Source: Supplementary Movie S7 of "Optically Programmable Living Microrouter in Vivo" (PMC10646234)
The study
The authors use scanning optical tweezers (1064 nm laser) to trap red blood cells (RBCs) inside a blood vessel in the tail of living, anaesthetised adult zebrafish. Five RBCs are arranged in a pentagon, and each is spun by a circularly scanned laser focus. Direction and speed are set separately for each cell. The authors study the local fluid flow this makes and its effect on nearby objects.

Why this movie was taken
It is one of the application tests. White-light transmission microscopy, 60x water objective, single view, no fluorescent marker. Labels at the start mark the five RBCs (1-5, "RBC Microrouter"), the blood flow direction, four platelets and a damaged area of the vessel (dashed outline). The platelets had been trapped and lined up in front of the pentagon beforehand. Dashed circles with arrows give the set rotation: red clockwise (2, 3), blue anticlockwise (1, 4, 5). A label reads "Speed: X3". No clock or scale bar is seen in the frames supplied; camera maximum 60 frames per second.

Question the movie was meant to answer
How, if at all, do the platelets' positions change over time while the five RBCs are rotated in this pattern?

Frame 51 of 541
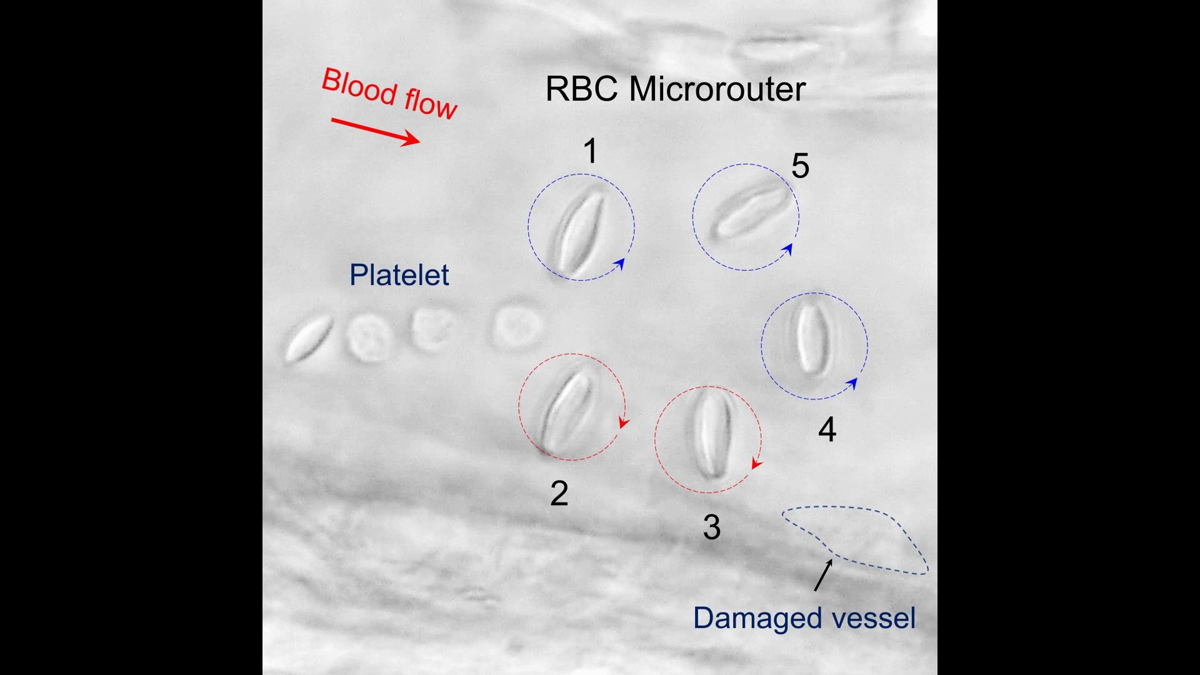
Inside a tail vessel of a living zebrafish, five red blood cells are held by light as small rotors just upstream of an injured stretch of wall. Fish red cells are flattened, nucleated ellipsoids, and all five stand edge-on as narrow spindles, as expected when a trap aligns a disc along the beam. Normally plasma carries such cells passively, while platelets (nucleated thrombocytes in fish) adhere where damage exposes the matrix beneath the endothelium.

The experiment asks whether spinning cells can steer platelets. At this scale viscosity dominates, so each rotor should drag the plasma around it. With the set directions, the facing sides of cells 1 and 2 both move into the pentagon, and those of cells 3 and 4 both move out toward the damaged wall. In the other three gaps neighbours turn the same way, so their facing sides oppose. The predicted route is therefore in at 1–2 and out at 3–4.

For now the four platelets queue outside, the leading one nearest the 1–2 gap. Three look round and the rearmost spindle-shaped, probably a similar cell seen on edge. No platelet is visible inside the ring or at the outlined injury. A single frame cannot show whether the red cells are already spinning or how fast the blood flows.

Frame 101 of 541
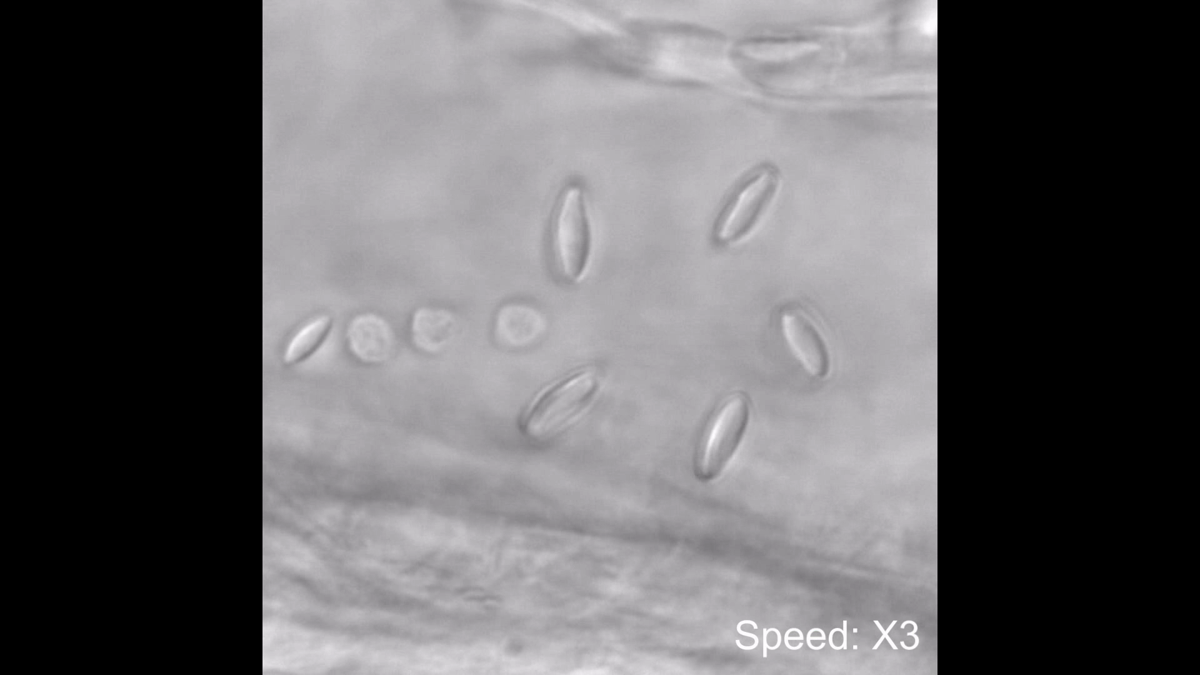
The five red cells have begun to turn, and each turns in its set sense: 1, 4 and 5 have rotated anticlockwise and 2 and 3 clockwise, all by roughly 20–25° from their labelled poses. They kept those poses until just before this frame, apparently a paused image behind the labels, so the wait says nothing about blood flow. A symmetric spindle looks the same after half a turn, so directions are read here as the smallest rotation.

The similar angles suggest similar starting speeds. The cells do not simply spin on the spot: each cell's centre shifts a little in the same sense as its long axis turns. The circling focus is probably pulling the cell round a point that lies off its centre. Plasma should start to shear around them almost at once, since inertia is negligible here.

The four platelets have not visibly moved. So small a turn would displace little plasma, and their own traps might still hold them, so the 1–2 entry route remains untested.

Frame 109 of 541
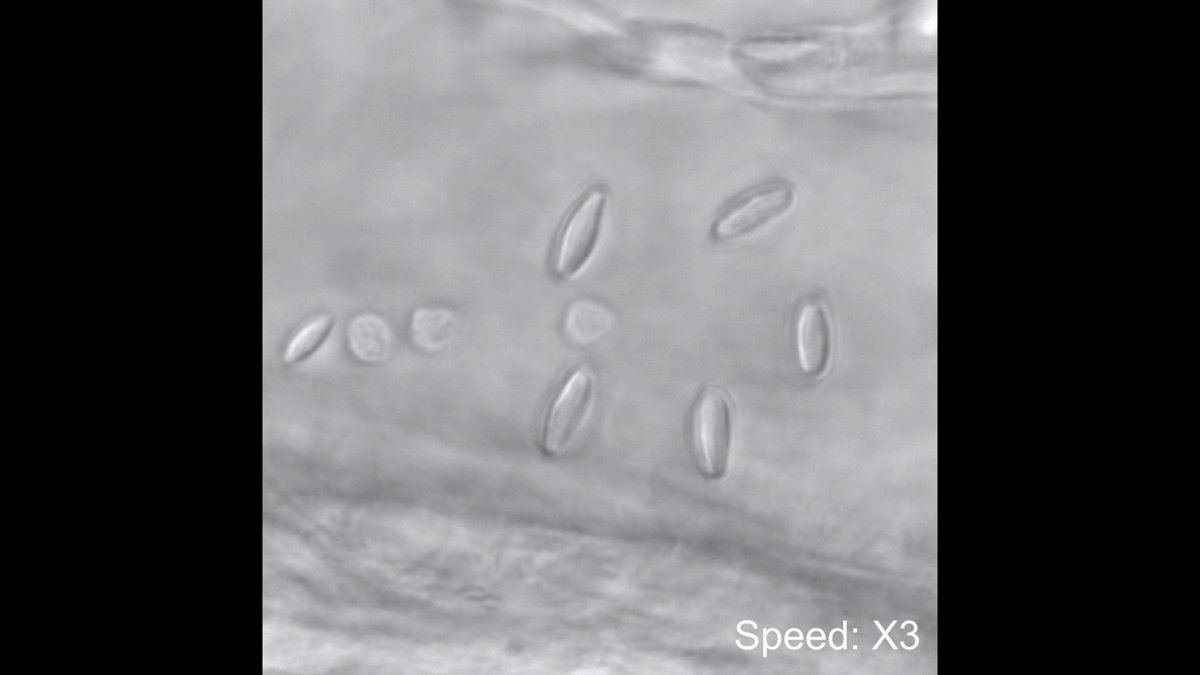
The counter-turning red cells 1 and 2 are drawing the first platelet into the pentagon. It has advanced by about one and a half of its own diameters and now sits in the gap between them, supporting the predicted entry route. All five rotors have kept their set directions and stayed in step, completing nearly one full turn.

The full turn shows how they work. Each cell's centre travels around a small circle, with a radius of about a fifth of the cell's length, while its long axis points outward, so it sweeps like an off-centre paddle. The platelet barely moved at first, advanced after the two cells began sweeping through the gap, then slowed as they swung away, so the transport looks pulsed.

The three platelets behind stayed put, which suggests a local pull that fades with distance, although traps may still hold them while ambient flow helps the leader. Plasma drag is the likely driver, but the leader passed close enough to the cell tips that direct nudging is possible.

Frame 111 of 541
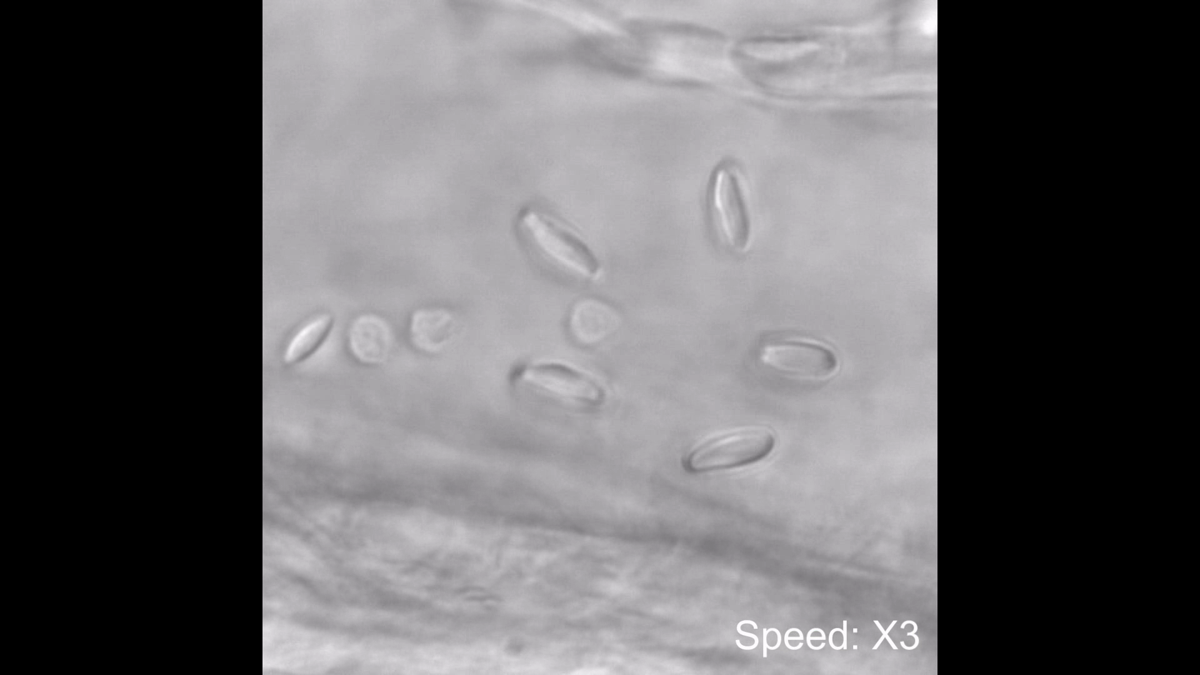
The leading platelet is coasting through the 1–2 gap while its two rotors make their return strokes. All five red cells turn a further 75–80° in their set senses, still closely matched. Cells 1 and 2 now sweep round the side facing the queue, away from the gap, and the platelet creeps inward by only about a tenth of its diameter.

This strengthens the pulsed picture. In viscous plasma the drag on the platelet should fall almost at once as a paddle moves away, with no momentum to carry it on. Because the return strokes pass farther off, they probably pull back less than the inward strokes push, leaving net entry. No backward slip is visible.

The creep also suggests that blood flow alone contributed little to the earlier advance, unless return drag is masking it. Cell 2 should reach the gap before cell 1, so the next push may be lopsided. The three queued platelets stay put, whether held by traps or simply too far away.

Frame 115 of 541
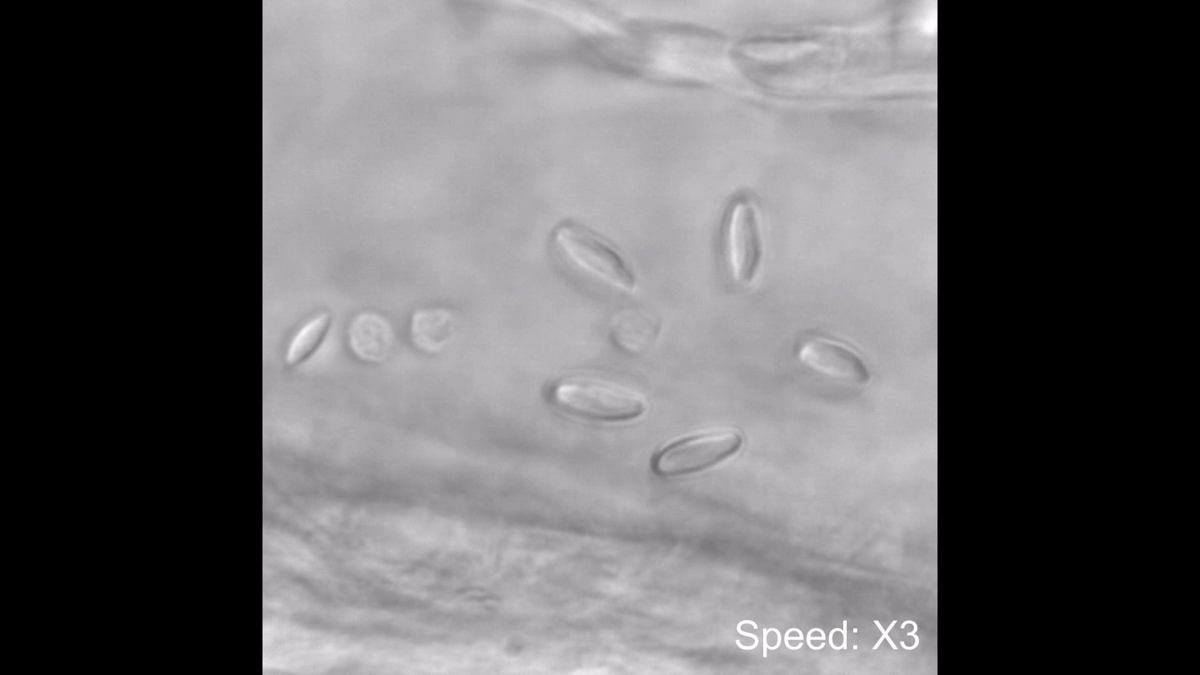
The first platelet has crossed the entry gap and now lies just inside the pentagon. All five red cells make roughly another half turn in their set senses, still in step, and this carries cells 1 and 2 through their inward strokes. The platelet advances by about 0.8 of its diameter, fastest in the first half of the stroke, then stalls as the paddle tips begin to swing away from it.

The push is lopsided, as expected. Cell 2 arrives first and the platelet drifts very slightly toward cell 1; cell 1 then follows and shifts it back toward cell 2's side. These opposite sideways pushes partly cancel while the inward ones add up, probably keeping the platelet near the midline. Each tip comes so close that it appears to touch the platelet, so contact or squeezed plasma may contribute alongside general flow.

The platelet also looks fainter, perhaps from a tilt or small change in depth. The other three hold their places, but if traps still hold them this cannot show how far the inward pull reaches. The exit route remains untested.

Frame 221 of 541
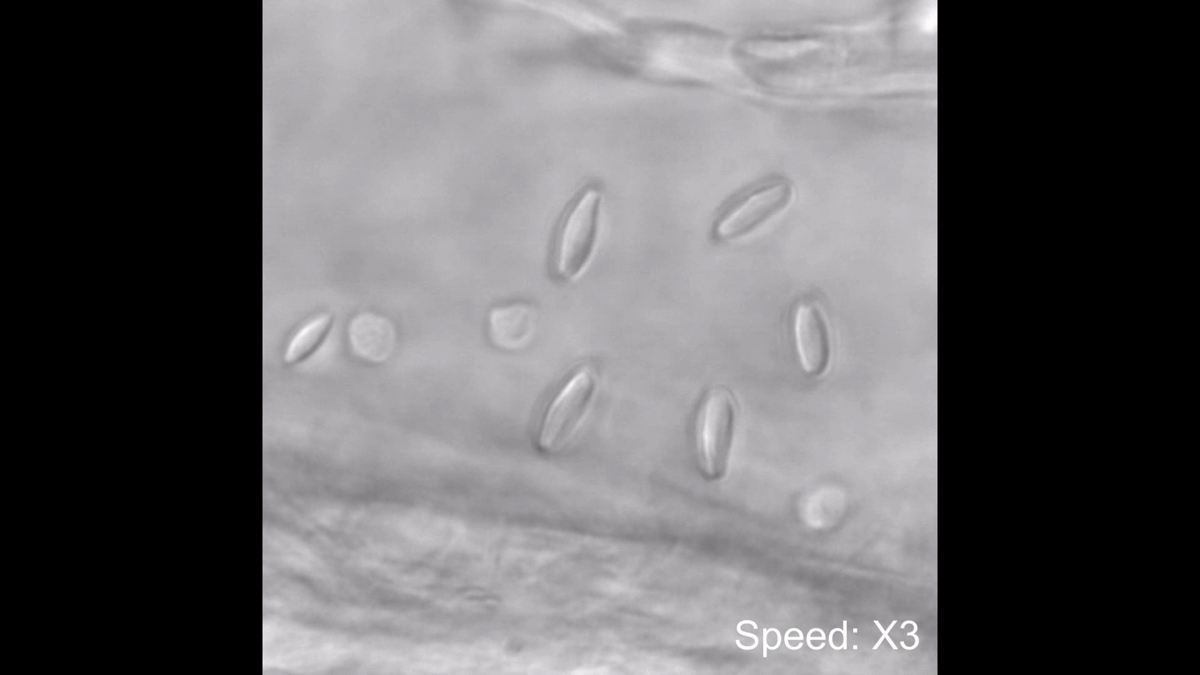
The router has delivered one platelet to the injured wall and is now drawing in a second. The first platelet crosses the pentagon, leaves through the 3–4 gap at about frame 144, and comes to rest beside the wall at the injury by about frame 170. From just inside the entry to the wall takes roughly six rotor turns. It uses no other gap, so the predicted exit is seen directly. Cell 3's tip comes almost into contact as it leaves, so nudging may add to plasma drag.

Its contrast changes along the way: it fades inside the ring, turns darker than its surroundings near the exit, and brightens again outside. A change in depth is the likeliest reason, though tilt could contribute. It then stays still for about six turns. Adhesion at the damage is one explanation, but a holding trap or very slow plasma near the wall would look the same.

The second platelet stays near its queue place until about frame 213, apart from a small shift against the third and a sudden sideways hop, probably from trap adjustment. It then advances about 1.7 diameters in one turn toward the 1–2 gap. Such a sudden start under steady paddling points to release from its own trap. It moves fastest as cells 1 and 2 sweep in and slower as they swing away, without halting, so the rotors' pull already reaches it but ambient flow may help. The last two still hold.

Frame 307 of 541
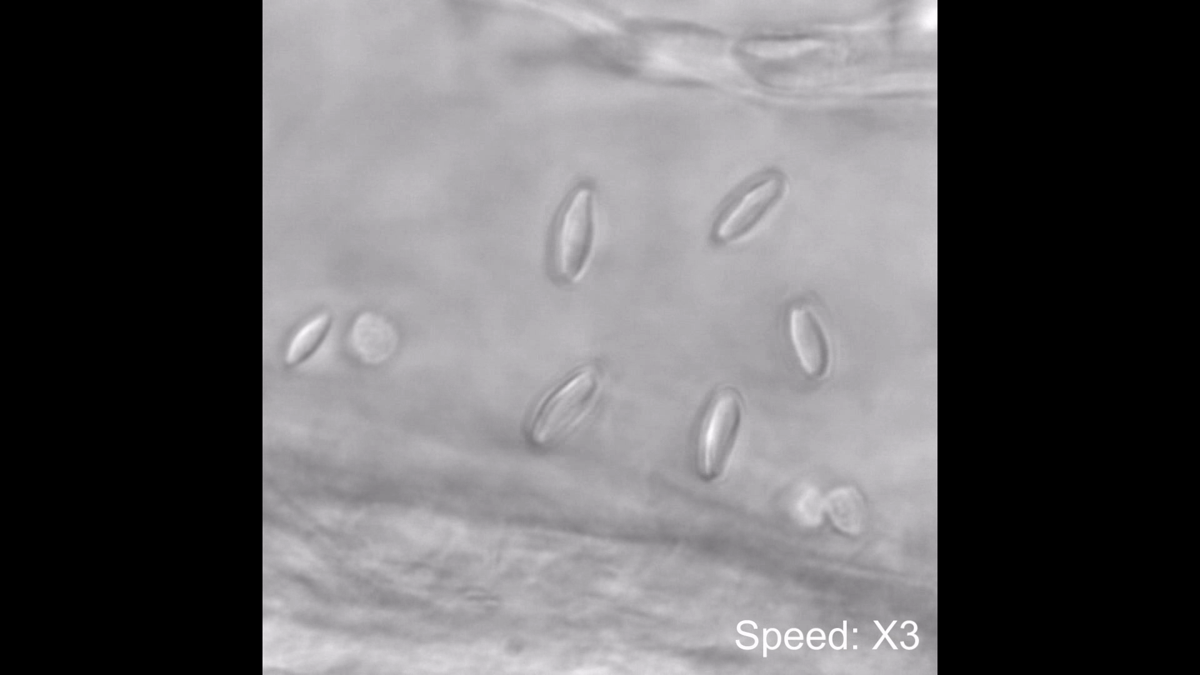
The rotating red cells deliver a second platelet to the injury, and its arrival displaces the first. It passes the 1–2 gap at about frame 228, crosses the pentagon and leaves through the 3–4 gap near frame 260, close to the tip of cell 3. Like the first, it darkens at the exit and brightens outside. It reaches the resident about seven to eight rotor turns after release. All five rotors keep their set directions and rhythm, so release of each platelet, rather than a change in rotor speed, probably sets the timing.

The newcomer meets the first platelet on its lumen side, then slides around it to the downstream side between about frames 281 and 300. As it wedges in, the first platelet shifts upstream along the wall by about a third of its diameter. This weakens my suggestion of firm adhesion: the first cell had been still for many turns, yet it gives way when another cell, or the plasma carried with it, pushes in. A weak trap could give way too.

The newcomer changes from round to more angular as the pair settles, which could be tilt, contact or an early shape change. The two focus differently, so they may overlap in depth rather than stick together; aggregation is unproven. The two queued platelets hold position, and the spindle-shaped one keeps its orientation, as expected of trapped cells.

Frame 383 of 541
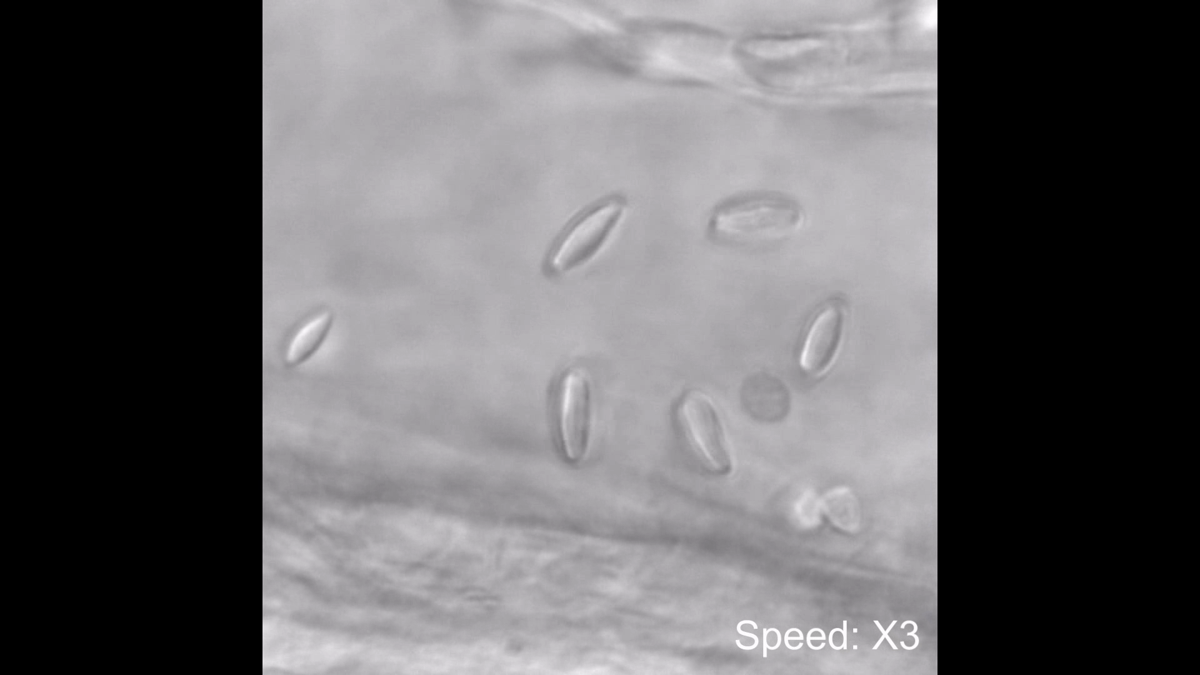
The rotating red cells have taken the third platelet through the ring and are now carrying it out through the 3–4 gap, the third cell to use this exit. It leaves the queue at about frame 315, passes the 1–2 gap near frame 340, and crosses the pentagon over the next four turns.

During the latest turn it moves about one diameter from inside the pentagon into the gap. It advances fastest while cells 3 and 4 sweep outward past it, then almost stops on their return strokes. At the start of the turn it even slips aside by about a tenth of its diameter as cell 3's end swings up toward it, so the transport is a ratchet-like series of uneven steps.

The stall suggests ambient flow adds little here, unless return drag is masking it. The platelet's path also slants toward the wall more steeply than the wall itself runs, which flow along the vessel would not readily produce. Cell 4's tip comes almost into contact, yet the platelet then drifts toward that side rather than away, favouring plasma drag over direct nudging. Like the first two, it fades inside the ring and looks dark near the exit. A repeatable change in depth, perhaps from vertical flow around the rotors, would explain all three.

The two platelets at the injury remain together and nearly still. The second keeps its angular outline, which tilt or contact could explain as well as activation. The spindle-shaped platelet stays put, presumably still trapped.

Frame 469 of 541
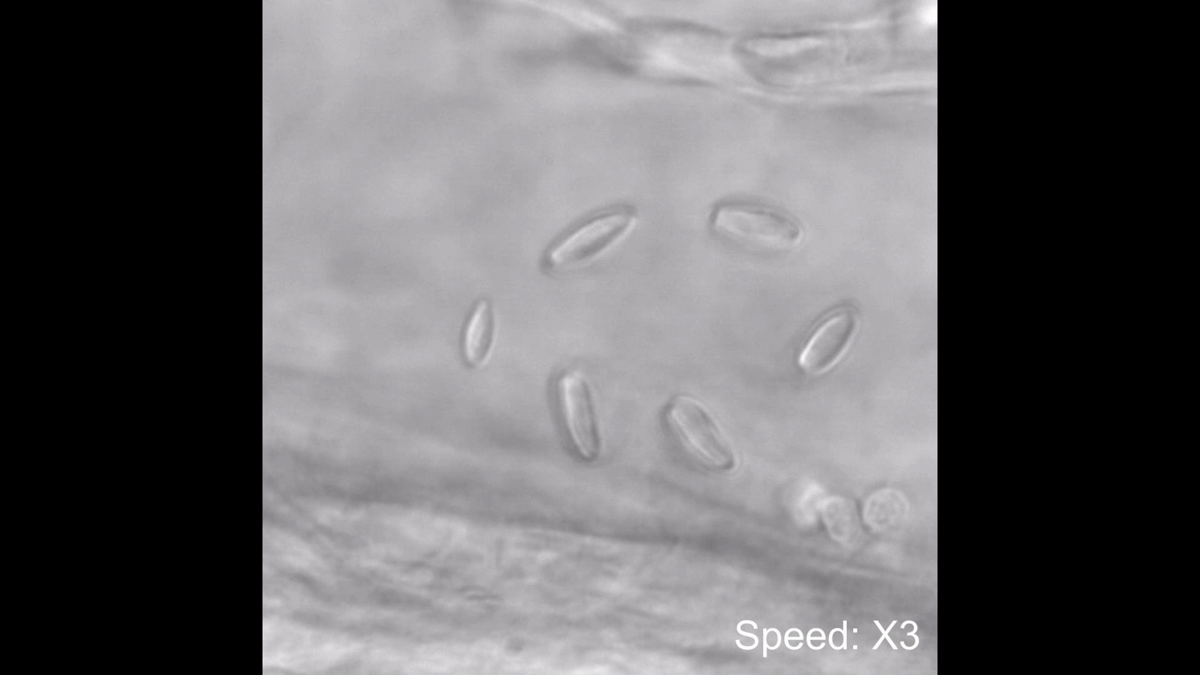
The router has placed the third platelet at the injury and is drawing in the fourth, so three of the four are now delivered. The third clears the 3–4 gap by about frame 390, brightens again, glides past the earlier pair and settles on their downstream side by about frame 418. It then stays still, with a thin gap to its neighbour. The three look collected rather than clearly aggregated, and a holding trap could still explain the stillness.

The second platelet reacts as the third arrives: within a few frames it shifts slightly and develops a tapered end that points toward the wall. This could be an early shape change at the damage, a stretched attachment, or simply a tilt forced by its neighbour.

The spindle-shaped platelet has left its queue position, suddenly, at about frame 446, so its trap was probably released. It swings from oblique to nearly perpendicular to its path within about a turn. After the first jump it drifts at about 0.7 body lengths per turn, then speeds up to about 1.2 as it nears the 1–2 gap. A uniform ambient flow would not accelerate it like this, so the rotors' pull probably grows as it approaches, although ambient flow may supply the slower part. Its pace is fairly even through inward and return strokes, unlike the pulsed passages in the gaps. The five rotors keep their set directions and rhythm.

